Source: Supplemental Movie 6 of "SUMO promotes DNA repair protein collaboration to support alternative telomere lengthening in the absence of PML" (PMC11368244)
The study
The authors work with human U2OS cells, an osteosarcoma line that maintains telomeres by alternative lengthening (ALT), in which the PML gene is knocked out so that PML bodies are absent. They use a chemical dimerizer to bring chosen proteins to telomeres and ask what SUMO and DNA repair proteins do there.

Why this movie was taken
It is the live test of the repair protein Rad52. A living PML knockout cell expresses mCherry-eDHFR-Rad52 and 3xHalo-GFP-TRF1; TRF1 is a telomere protein, so its foci mark telomeres. The dimerizer TFH, which links eDHFR to Halo, was added after the first time point. Left panel: composite, Rad52 magenta and TRF1 green; middle: Rad52 alone; right: TRF1 alone. The methods describe maximum projections of z-stacks and intervals of about 5 min; the printed clock runs from 0 to 158.588 min over 27 frames. Scale bars 5 µm. A white box is the authors' mark for a region of interest.

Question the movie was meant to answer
After the dimerizer is added, do the location, number, size, brightness or behaviour of the Rad52 and TRF1 signals change, and if so how and when?

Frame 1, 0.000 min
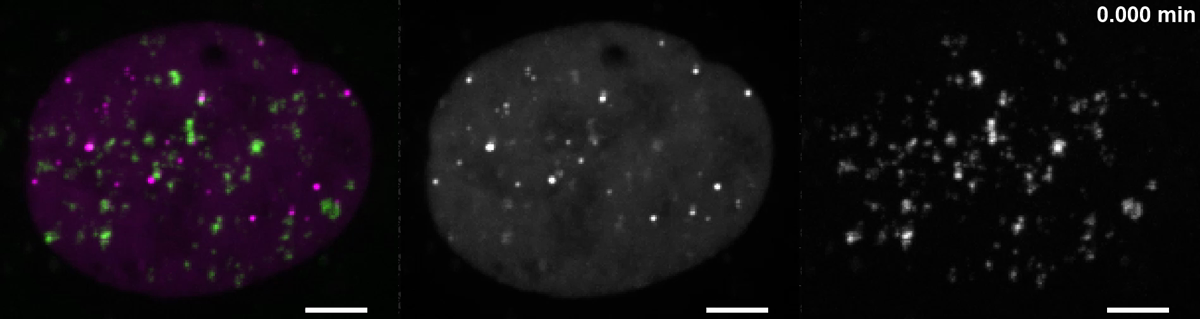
This U2OS nucleus keeps its telomeres long without telomerase, using ALT, in which a broken or stressed telomere copies sequence from another by homology-directed repair. Rad52 serves that repair by binding single-stranded DNA and annealing complementary strands. In ALT cells, telomeres usually gather with repair factors in PML bodies, but this line lacks PML, so that scaffold is gone. TRF1 binds duplex TTAGGG repeats directly, and here its Halo tags make each telomere a docking site. TFH will bridge Halo to the eDHFR on Rad52, testing whether Rad52 delivered to telomeres is enough to change their behaviour, for instance by clustering them.

Before the dimerizer, the two proteins are largely separate. Rad52 fills the nucleoplasm as a diffuse, recruitable pool, with a dozen or so bright compact foci and some fainter ones. Most lie away from TRF1; one overlaps a telomere signal and another abuts one, though in a projection that could be chance stacking. A faint Rad52 signal also follows the brightest TRF1 patches, either slight natural loading or spill-over from GFP. The Rad52 foci are probably repair sites elsewhere in the genome or overexpression assemblies. TRF1 marks many scattered telomeres of very unequal brightness, as expected from ALT's uneven telomere lengths, and some already sit in irregular groups, so later clustering must be judged against this baseline.

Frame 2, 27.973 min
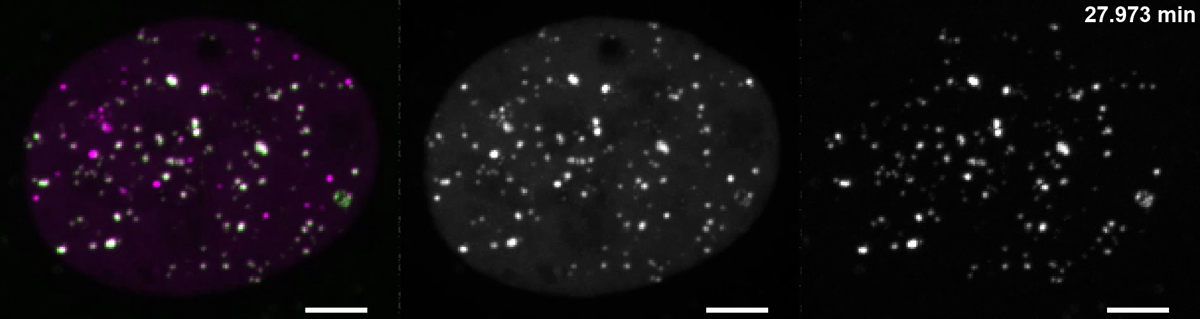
The dimerizer has coupled Rad52 to telomeres across the nucleus: about nine in ten TRF1 foci now carry Rad52, against roughly a quarter before, and the nucleoplasmic Rad52 haze is about a quarter dimmer, consistent with free protein being captured by Halo sites. Recruitment falls within these 28 minutes, but its onset and speed can't be read from two points.

The telomere signals have also changed form, from ragged patches to compact, rounded foci. Total TRF1 signal stays about the same, so the brighter foci reflect TRF1 drawn together rather than more TRF1. Rad52 assembles into oligomers and rings at high concentration (PMC12002259), so it could bridge several TRF1 molecules and compact the chromatin. Less telomere motion during the z-stack could contribute; the Rad52 foci were already crisp before the dimerizer, which argues against whole-nucleus blur. Neighbouring telomeres may have joined within some patches, but many small foci and a closely apposed pair remain separate, so there is no wholesale clustering yet.

Several original Rad52 foci stay TRF1-free, probably because TRF1 is held on telomeric DNA. One faint Rad52 group has about doubled its signal, with a new bright focus at its margin. One TRF1 clump near the nuclear edge is the exception, mottled and carrying about a third as much Rad52 per TRF1 as other telomeres.

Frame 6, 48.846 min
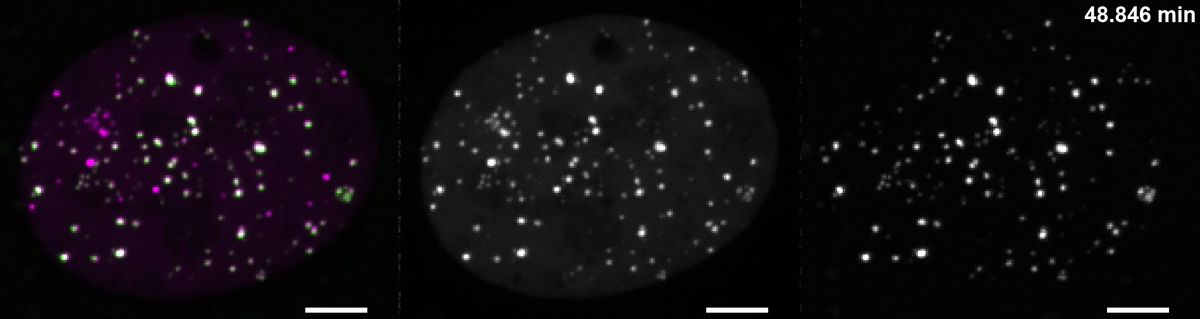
Telomeres carrying Rad52 now join locally at several sites, while recruitment looks close to complete: Rad52 per telomere no longer rises and the nucleoplasmic haze fades only slightly. Near the upper nuclear edge, a ragged cluster rounds up into one bright focus by 33 min. In the lower nucleus, two touching telomeres become one brighter focus by 38 min and stay so. Two others there touch at 38 min, reopen at 44 min and appear as one focus by 49 min, about as bright in TRF1 as both together. Such slow meetings fit chromatin diffusing until nearby telomeres touch and Rad52 oligomers, probably through bridging, hold some of them together.

Contact does not guarantee fusion. A pair near the nuclear edge overlaps as one elongated body at 38 min, but its two telomeres show again from 44 min and are about 0.7 µm apart by 49 min. A short row in the interior rearranges: two members end up touching while a third moves away. The bright apposed pair stays as two foci throughout.

The latest merger could still be overlap in the projection unless it persists. The Rad52-only group still gains no clear TRF1, and the TRF1 clump near the nuclear edge remains mottled, so these assemblies do not readily mix with the Rad52-loaded telomeres.

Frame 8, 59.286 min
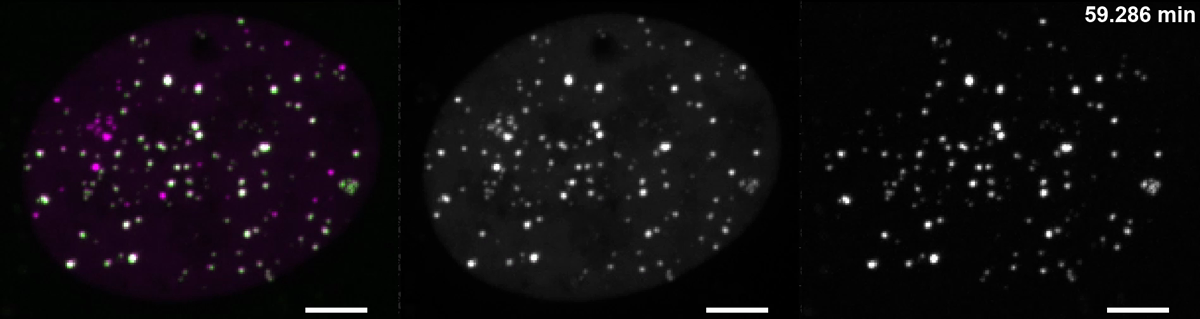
Telomeres are still meeting and parting, and contact between two Rad52-loaded telomeres can be reversed. In the nuclear interior, a touching pair loosens and by 59 min stands clearly apart. Near the nuclear edge, the pair that had overlapped at 38 min now separates, from about 0.7 to 1.0 and then 1.7 µm, as its brighter member settles beside a dim neighbour. Touching alone therefore does not ensure that Rad52 oligomers hold telomeres together: some contacts are probably chance encounters of diffusing chromatin, or overlap in the projection. Other partners are steadier: the bright apposed pair stays together without fusing, perhaps because each telomere is tethered to its own chromosome or the bridges between them are few, and the foci that formed by local joining up to 49 min stay single.

One small Rad52-loaded telomere abuts a bright Rad52-only focus, yet that focus gains no obvious TRF1, so shared Rad52 alone does not make them coalesce here. Recruitment and the nucleoplasmic pool look steady, and the mottled TRF1 clump persists. There is no clear net fall in telomere number over these 10 min.

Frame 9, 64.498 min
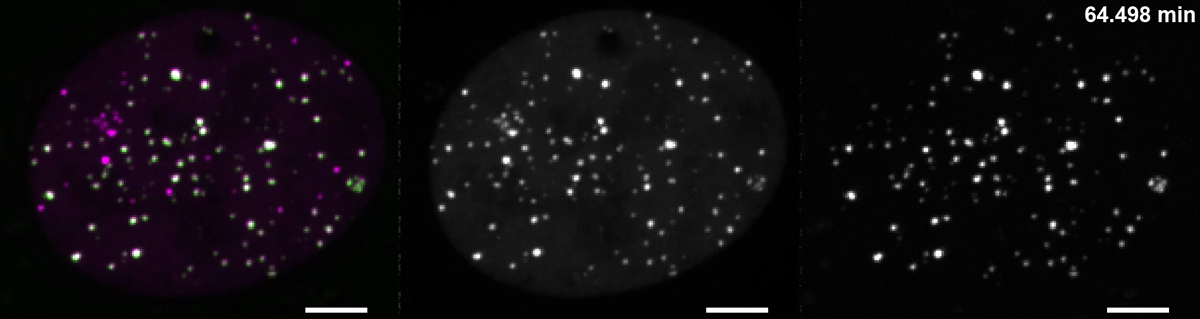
The Rad52-loaded telomeres keep rearranging locally, and the clearest change is in a small group in the nuclear interior, below a bright Rad52-only focus. Two or three dim telomeres that formed a lobed cluster at 59 min now appear as one rounder, brighter focus carrying both proteins. A neighbouring telomere from the group instead seems to draw up toward the short chain beside the Rad52-only focus. This fits partners close enough for Rad52 oligomers, probably by bridging, to compact them. Overlap in depth could look the same, so the join needs to last.

Elsewhere, two telomeres that lay close together now sit somewhat farther apart, while the bright apposed pair still touches without fusing. Diffusion thus still seems to set who meets whom, with only some meetings ending in a join. The small telomere abutting the Rad52-only focus stays there without visibly passing TRF1 into it, and the mottled TRF1 clump persists. Recruitment appears unchanged.

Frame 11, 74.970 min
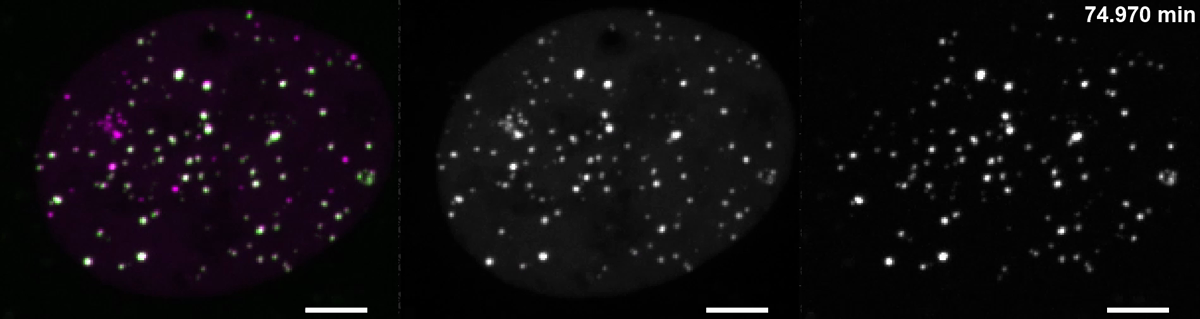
Rad52-loaded telomeres keep exchanging neighbours, and even long-lasting contacts can loosen. The bright apposed pair in the nuclear interior separates stepwise over these 10 min, its centres going from about 0.85 to 1.25 µm apart, and a dim TRF1 focus now shows between the two. I earlier called this pair steady; its contact was only slow to release, so whatever held it was weak or was never a true bond. In the lower nucleus, another bright telomere and its dimmer neighbour also move apart.

Some joins hold. The focus that formed from the dim lobed cluster at 64 min remains a single bright focus, which makes simple overlap less likely. The brightest central telomere keeps its small satellite, and the two form a tapered, still lobed body. Toward the upper edge, a dim telomere first lies slightly farther from a brighter one, then touches it within about 5 min, without fusing.

This back-and-forth fits constrained chromatin diffusion with Rad52 bridging that is often weak or reversible, although projection hides depth. Recruitment looks unchanged, with no clear net clustering. The Rad52-only group stays TRF1-free and the Rad52-poor TRF1 clump persists, so the two still do not mix.

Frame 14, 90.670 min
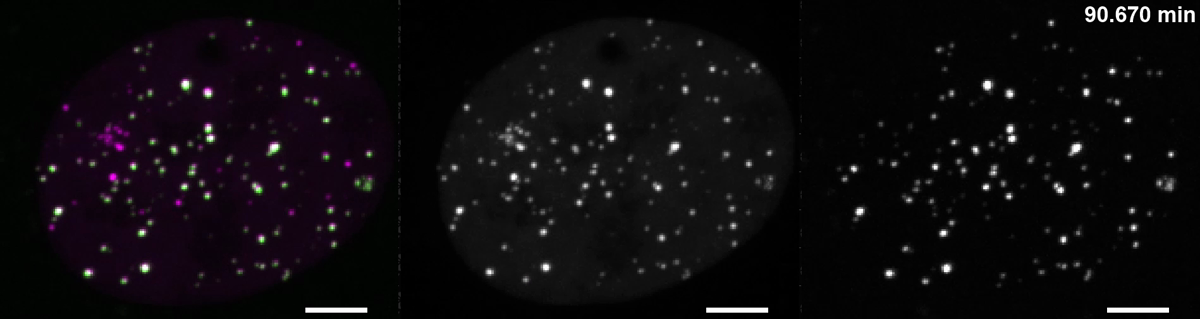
Rad52-loaded telomeres now come together at several sites, with the clearest approach in the nuclear interior. There, a bright telomere and its dimmer neighbour close from about 0.9 to 0.65 µm within 5 min, ease slightly apart, then overlap as one elongated body by 90.7 min. A second pair touches, pivots and loosens before touching again. The bright pair that separated earlier also narrows, reopens and narrows its gap; its partners never drifted far, so a loose tether is more plausible than I suggested.

Two of the brightest telomeres draw nearer, from roughly 2.4 to 2.1 µm. Rad52 bridging seems unlikely to pull across that distance, so chromatin motion, or a tilt seen in projection, is the better explanation. A dim pair meanwhile separates stepwise, and another dim focus resolves into two.

Contact therefore often remains reversible, and the elongated body is not yet a proven fusion. By contrast, the focus formed from the dim cluster has now stayed single for over 25 min. Recruitment, the Rad52-only group and the Rad52-poor TRF1 clump look unchanged.

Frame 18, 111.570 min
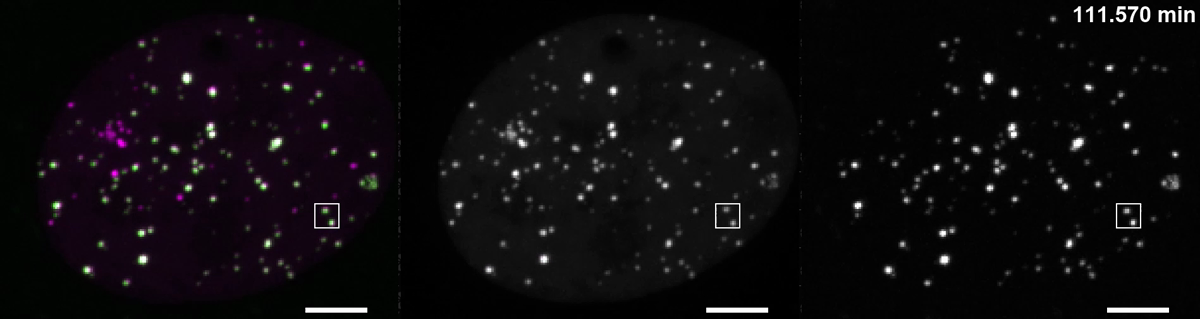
Rad52-loaded telomeres remain mobile, and many of their contacts stay reversible. The elongated body in the nuclear interior was not a fusion: its two telomeres lie side by side by 96 min, stand apart at 101 min, then come back together while remaining two foci. The bright pair above them follows a similar cycle and ends touching, so both behave like partners confined near each other and able to meet repeatedly. The two brightest telomeres I described as drawing nearer now move apart, from about 2.1 to 2.4 µm, arguing against a sustained pull.

Some groups still gather: a third telomere closes on a loose pair to make a compact trio by 111 min, although one dim focus resolves into two. In the authors' boxed region, the two Rad52-carrying telomeres are the edge pair that overlapped at 38 min and then drifted apart; they stay about 1.3 to 1.4 µm apart, then approach to about 1.1 µm in the last 5 min, a shift within ordinary chromatin wandering.

Not every contact reverses: the foci formed from the dim cluster and from the small lower pair have stayed single for about 45 and 60 min. The Rad52-only group is slightly brighter although the nucleoplasmic pool and isolated Rad52-only foci have faded, so it probably still gathers Rad52; it and the Rad52-poor TRF1 clump persist unmixed. Lasting joins occur, but there is no clear net clustering.

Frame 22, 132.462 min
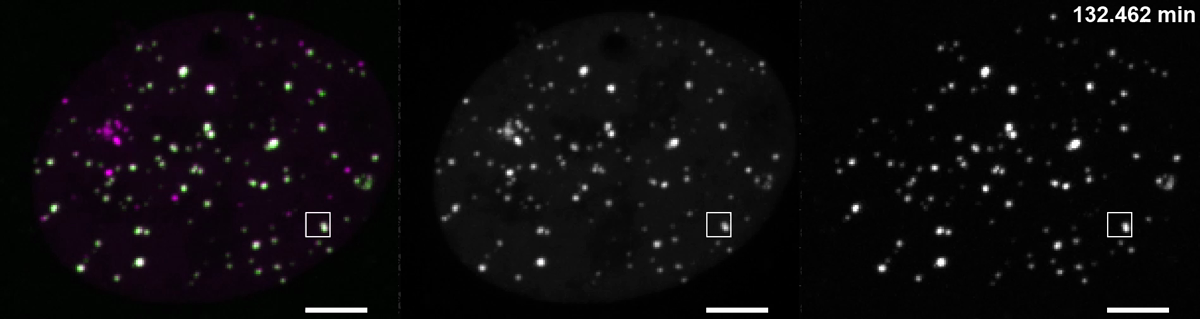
Two Rad52-loaded telomeres in the authors' boxed region now meet again and appear to join. They stay about 1 µm apart until 117 min, then within one 5 min interval become a single elongated body carrying both proteins. Its TRF1 signal roughly matches the two telomeres together, so neither has simply left the field. That body turns from lying crosswise to nearly upright by 127 min and holds together to 132 min. These same telomeres touched from 28 to 49 min and then drifted nearly 2 µm apart, so constrained diffusion probably brings them together repeatedly. Rad52 bridging may keep them so this time, but the body is still oblong, and earlier overlaps came apart.

In the nuclear interior, a dim telomere joins a bright pair as a row of three, then merges with its nearer partner, which brightens, while the pair itself separates. The loose trio keeps changing shape but stays together. Another pair closes from about 2 to 0.8 µm, still as two foci.

The Rad52-only group and mottled TRF1 clump persist. Joining remains local and selective, with no nucleus-wide clustering.

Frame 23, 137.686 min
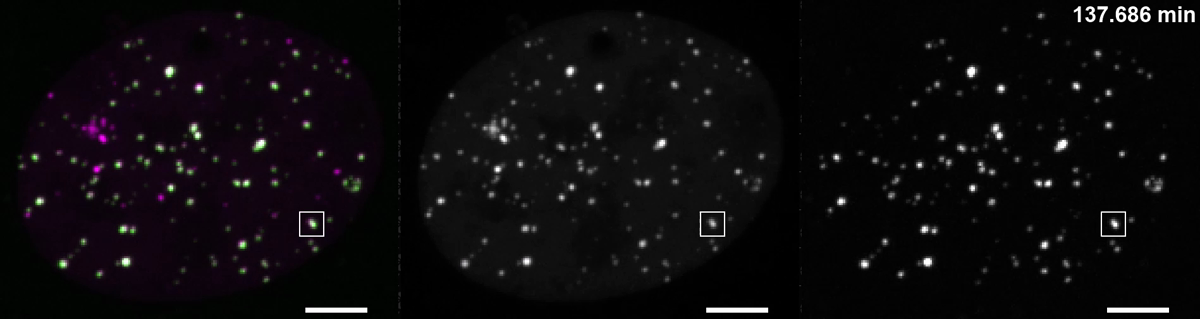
The boxed pair of Rad52-loaded telomeres stays joined, now through about 15 min of consecutive frames since the two met, and still carries both proteins. The body remains slightly oblong and tilts a little from its near-upright position. Persistence makes a real, probably Rad52-bridged, association more likely than a passing overlap, though complete fusion is unproven.

Elsewhere contacts remain loose. The brightest telomere in the lower nucleus lets its dim satellite show as a separate focus, and a nearby interior pair swivels and opens slightly. A small telomere closes from about 0.8 to 0.5 µm on a bright Rad52-only focus until they touch, yet that focus gains no TRF1; another telomere at the nuclear edge pivots around its Rad52-only neighbour without mixing.

The whole nucleus shifts by about 1 µm, so only relative movements count. Recruitment, the Rad52-only group and the mottled TRF1 clump look unchanged.

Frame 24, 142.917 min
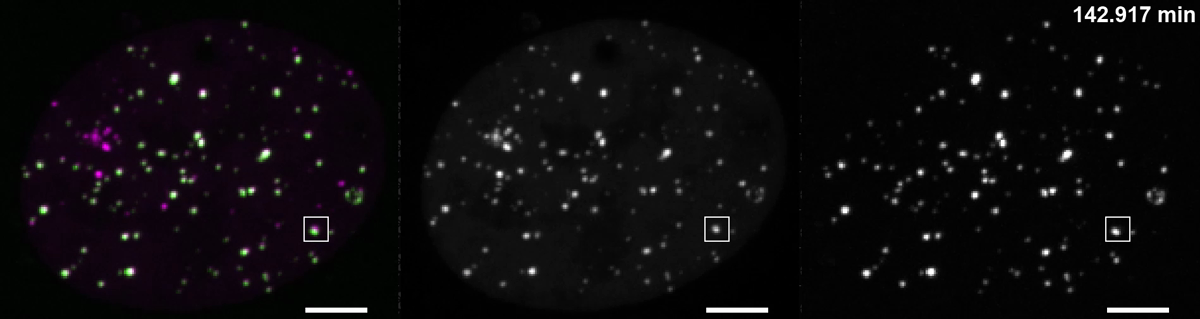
The boxed Rad52-loaded telomeres remain joined about 20 min after they met, as one compact body carrying both proteins that now looks turned back toward crosswise. The two turn as a unit while other partners let go, which strengthens the case for a real, probably Rad52-bridged, association. The slight offset between Rad52 and TRF1 appears at many foci as the nucleus drifts, so it probably isn't separation of the proteins.

Other contacts stay exchangeable. In the nuclear interior, one telomere switches partners: its touching pair opens from about 0.5 to 0.7 µm while a third telomere closes from about 0.8 to 0.6 µm. A pair in the lower nucleus widens to about 0.9 µm. The small telomere that had just touched a bright Rad52-only focus has swung off to about 0.75 µm, leaving no TRF1 behind, so that contact was brief and unproductive.

Recruitment, the Rad52-only group and the mottled TRF1 clump look unchanged, still with no nucleus-wide clustering.

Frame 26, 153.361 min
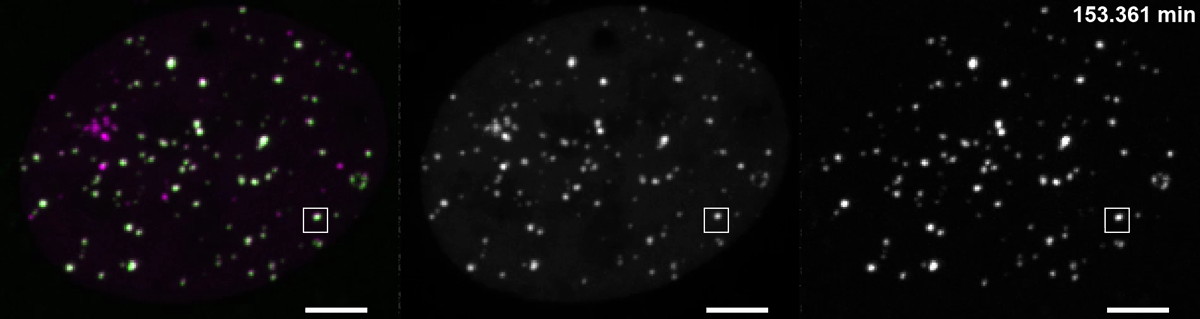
The boxed Rad52-loaded telomeres stay joined, now about 30 min after they met. They form one compact, nearly round body at 148 min and a slightly oblong one at 153 min, still carrying both proteins. No partner reappears, so a durable association is now well supported. Rad52 bridging probably contributes, although the limited resolution can't show whether the DNAs have annealed or recombined.

Other telomeres keep trading neighbours. In the nuclear interior, one member of a close pair leaves its partner, the gap opening steadily from about 0.7 to 1.0 µm, as it nears a second pair, from about 2.3 to 1.3 µm. That second pair also tightens, so the four now line up in a row without fusing. Toward the upper nuclear edge, two dimmer telomeres close from about 1.4 to 0.8 µm. The loose trio and bright apposed pair stay together as separate foci, as expected of locally confined chromatin.

Rad52 loading, the Rad52-only group and the mottled TRF1 clump look unchanged; joining remains selective.

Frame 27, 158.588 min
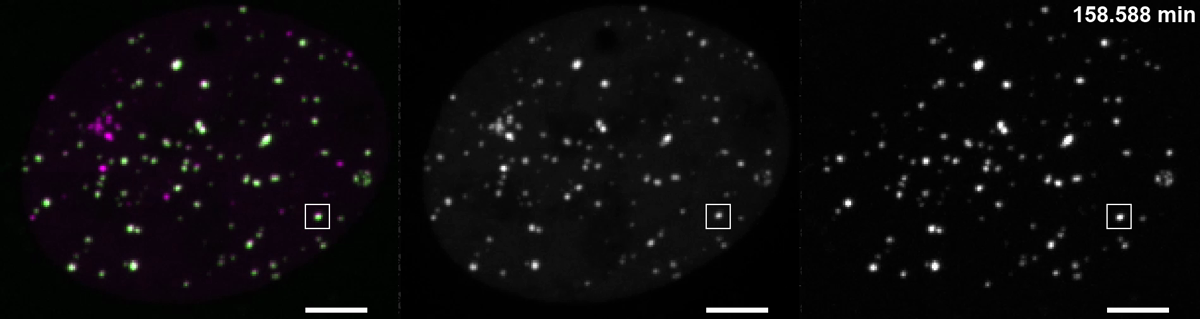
The boxed Rad52-loaded telomeres end the movie as one compact body carrying both proteins, about 36 min after they met. It is not the only lasting join: the focus formed from the dim cluster has stayed single since 64 min, and the one from the small lower pair since 49 min.

Elsewhere, telomeres still exchange contacts. In the nuclear interior, the row of four breaks up: the second pair, about 0.7 µm apart, closes into one elongated body, while the telomere approaching it backs off to about 1.5 µm, toward its original partner. That body appears only in this last frame, so it could be overlap rather than fusion. In the loose trio, two members tighten as the third moves off to about 1 µm. The bright apposed pair narrows to about 0.5 µm, while the two dimmer telomeres near the upper edge reopen to about 1 µm.

The Rad52-only group and mottled TRF1 clump persist. Overall, the dimerizer loads Rad52 onto most telomeres early. Afterward they meet by probably diffusive motion; some meetings end in lasting local joins and many reverse, with no nucleus-wide clustering. Without a control, this movie can't show how much Rad52 itself promotes the joins.

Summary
In these ALT cells, TRF1 binds telomeric repeats, and TFH links its Halo tags to eDHFR-Rad52. Before TFH (0 min), Rad52 filled the nucleoplasm and formed foci mostly away from telomeres, while TRF1 marked ragged, unequal patches. By 28 min about nine in ten TRF1 foci carried Rad52, the nucleoplasmic pool had fallen by about a quarter, and the TRF1 patches had become compact, rounded foci with little change in total TRF1. Rad52 oligomers may have drawn each patch together.

From about 30 to 159 min the loaded telomeres met and parted locally, probably by constrained chromatin diffusion. Several small groups joined for good: an upper-edge cluster by 33 min, lower pairs by 38 and 49 min, and a dim cluster at 64 min, each staying one focus to the end. The boxed pair shows both outcomes. Its members overlapped at 38 min, drifted up to 1.9 µm apart, met again between 117 and 122 min and stayed one body to 159 min, with about the TRF1 signal of both. Rad52 bridging or condensate-like coalescence could explain this. Many other contacts reversed, a Rad52-only group and a mottled TRF1 clump persisted, and no nucleus-wide clustering developed.

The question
Partly answered. Comparing 0 with 28 min clearly shows Rad52 moving to telomeres and TRF1 foci becoming rounder and brighter; onset within that interval is unresolved. The frames from 28 to 64 min and the boxed series from 112 to 159 min show telomeres joining and staying joined; those from 91 to 112 min show other contacts reversing. Resolved TRF1 foci number about 130 at 28 min and 113 to 126 later, a fall of roughly a tenth that is close to the scatter between frames. Total nuclear Rad52 signal drops by about 45% from 28 to 159 min and telomeric Rad52 falls too, so the late dimming is more likely bleaching or protein loss than capture. One cell without a no-dimerizer or Rad52-mutant control cannot show that Rad52 causes the joins, and projection hides depth.

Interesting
1. Telomere patches become round by 28 min. Rad52 oligomers may compact telomeric chromatin or join neighbours within a patch. The change is clear, the cause uncertain, since less motion smear could contribute. A companion cell recruiting SUMO3 that cannot bind SIMs shows no such narrowing, but its foci were already compact. Test with faster 3D imaging, eDHFR alone and oligomerization-deficient Rad52.

2. One Rad52 group without clear TRF1 is faint at 0 min, doubles by 28 min and gains roughly another quarter by 159 min, while nucleoplasmic, telomeric and isolated Rad52 foci all dim. It probably keeps gathering Rad52; touching telomeres pass no visible TRF1 into neighbouring Rad52-only foci. It may be a cluster of damage sites or an overexpression assembly; yeast Rad52 forms droplets that fuse (PMC7000754). The growth is measured, the identity unknown. Test with γH2AX, RPA and telomere FISH, near-endogenous Rad52 levels, and photobleaching.

3. A TRF1 clump near the nuclear edge stays mottled and carries only a third to a half as much Rad52 per TRF1 as other telomeres. It may be crowded telomeres, extended repeats or a TRF1 aggregate with poorly accessible Halo sites. I am confident it differs, but not why, in a single cell. Test with telomere FISH, super-resolution imaging, a fluorescent Halo ligand and more cells.

